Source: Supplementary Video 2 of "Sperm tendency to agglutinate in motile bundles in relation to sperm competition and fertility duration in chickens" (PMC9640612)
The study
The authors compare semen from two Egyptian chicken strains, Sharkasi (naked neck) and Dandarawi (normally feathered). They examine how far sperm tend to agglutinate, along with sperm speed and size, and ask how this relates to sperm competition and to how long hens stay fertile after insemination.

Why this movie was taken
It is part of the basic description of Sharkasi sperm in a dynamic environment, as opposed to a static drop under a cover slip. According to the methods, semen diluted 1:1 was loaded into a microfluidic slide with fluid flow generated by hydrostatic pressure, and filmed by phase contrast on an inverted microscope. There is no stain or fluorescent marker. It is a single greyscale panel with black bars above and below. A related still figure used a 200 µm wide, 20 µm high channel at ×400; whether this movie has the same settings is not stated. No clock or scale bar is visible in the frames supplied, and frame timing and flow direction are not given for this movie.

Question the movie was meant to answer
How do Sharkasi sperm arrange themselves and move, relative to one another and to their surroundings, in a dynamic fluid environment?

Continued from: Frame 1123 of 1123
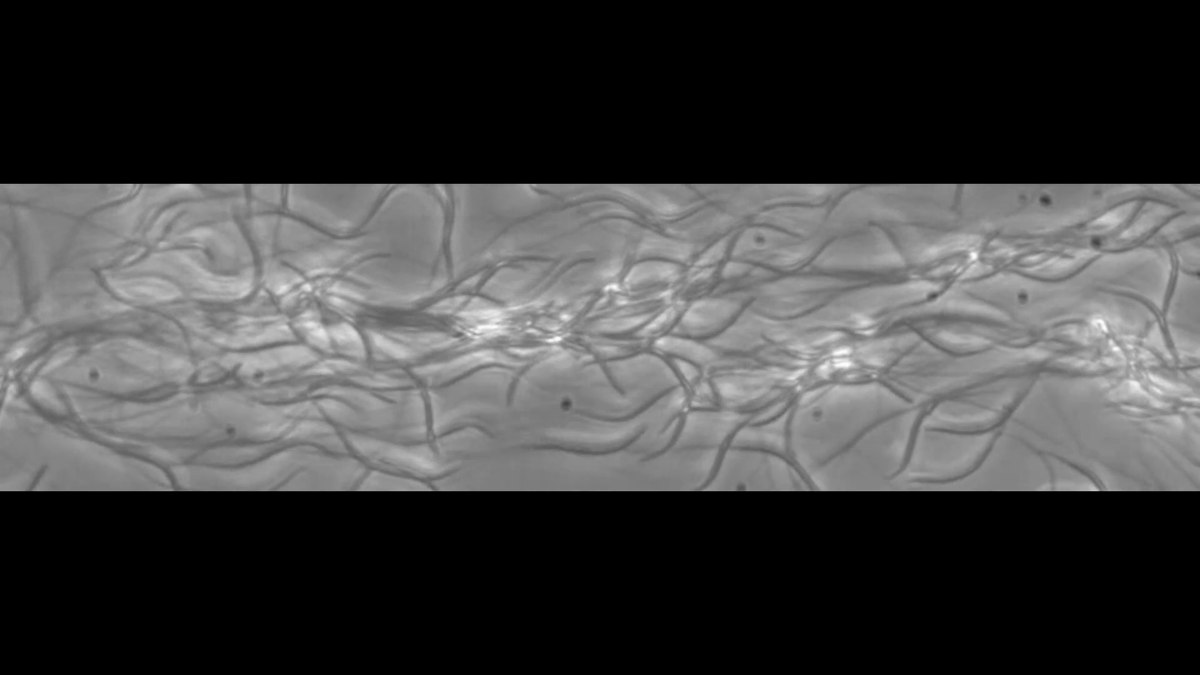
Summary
Rooster sperm are threadlike cells driven by flagellar bending. Here beating probably both brings neighbours into side contact and peels them apart, so the group persists while its members change. No clock is visible, so times are frame numbers.

At frame 1 the cells already formed one dense strand with two thin branches. By frame 307 its waist had loosened, and by 388–475 cells had interwoven much of the gap between branches. Junctions lasted for tens to hundreds of frames, but nodes that looked fixed often dissolved, including the dark knot by 475 and a radiating group by 619. The knot's site then refilled from about 481.

A second, already interwoven strand entered along the lower edge from about 545, crossed the field by about 780, and swung inward by 919. It linked to the first strand near the far end (about 701–757), again at about 883–945, and by a bridge from about 963 that was thinned but present at 1123. It advanced toward the far end, while the first strand's core stayed in place and repeatedly repacked.

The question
The movie answers this partly. Sharkasi sperm arrange themselves mainly side by side, in braided strands running along the field, and move as changing bundles more than as isolated swimmers (frames 1, 475, 1123). Most free, dark ends, probably heads, point toward the far end: about two to one among cells attached to a strand. Neighbours bend together, separate and regroup, and strands join across open fluid (736, 1000). One strand is held and the other travels in the same channel, so attachment probably matters. This fits motile, reversible agglutination.

It does not establish adhesion over entanglement, alignment by flow or trapping in seminal material. Nothing in view marks the fluid, so the travel could be head-first swimming, towing or flow. In similar channels most Sharkasi bundles swam against the flow [PMC9338266]. Individual identities are mostly unknown, and this movie has no static or Dandarawi comparison, so effects of flow or strain cannot be judged.

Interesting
1. Sperm repeatedly repacked a dark band beside the waist in nearly the same place (about 313–1123). A surface patch, trapped material or local flow may gather changing cells. I am moderately sure of the recurrence, unsure of the cause. Tracking sparsely labelled sperm with tracer beads, in coated and uncoated channels, would test this.

2. Single cells in similar fluid behaved very differently: an arched cell off the upper margin beat almost in place from about 61 to 451, while a hooked cell passed it at several times its rate. Tethering by the tail is my guess for the first. Tracer beads and stepped or reversed flow would separate tethering, swimming and carriage.

3. Most junctions yielded, and the bridge's junction moved without the link being lost (1000–1066). Contacts may slide or re-form, letting groups cohere without immobilising their cells. I am moderately sure of the movement but not of the mechanism. High-speed three-dimensional imaging and immotile sperm could separate adhesion from entanglement.

4. A rounded body became a ragged clump, then a lattice of threads beside the bridge (1033–1123). Coiled sperm or seminal debris may seed a node. My confidence is low, because rolling or focus could mimic this. DNA and membrane stains, and washed versus debris-seeded semen, would test it.

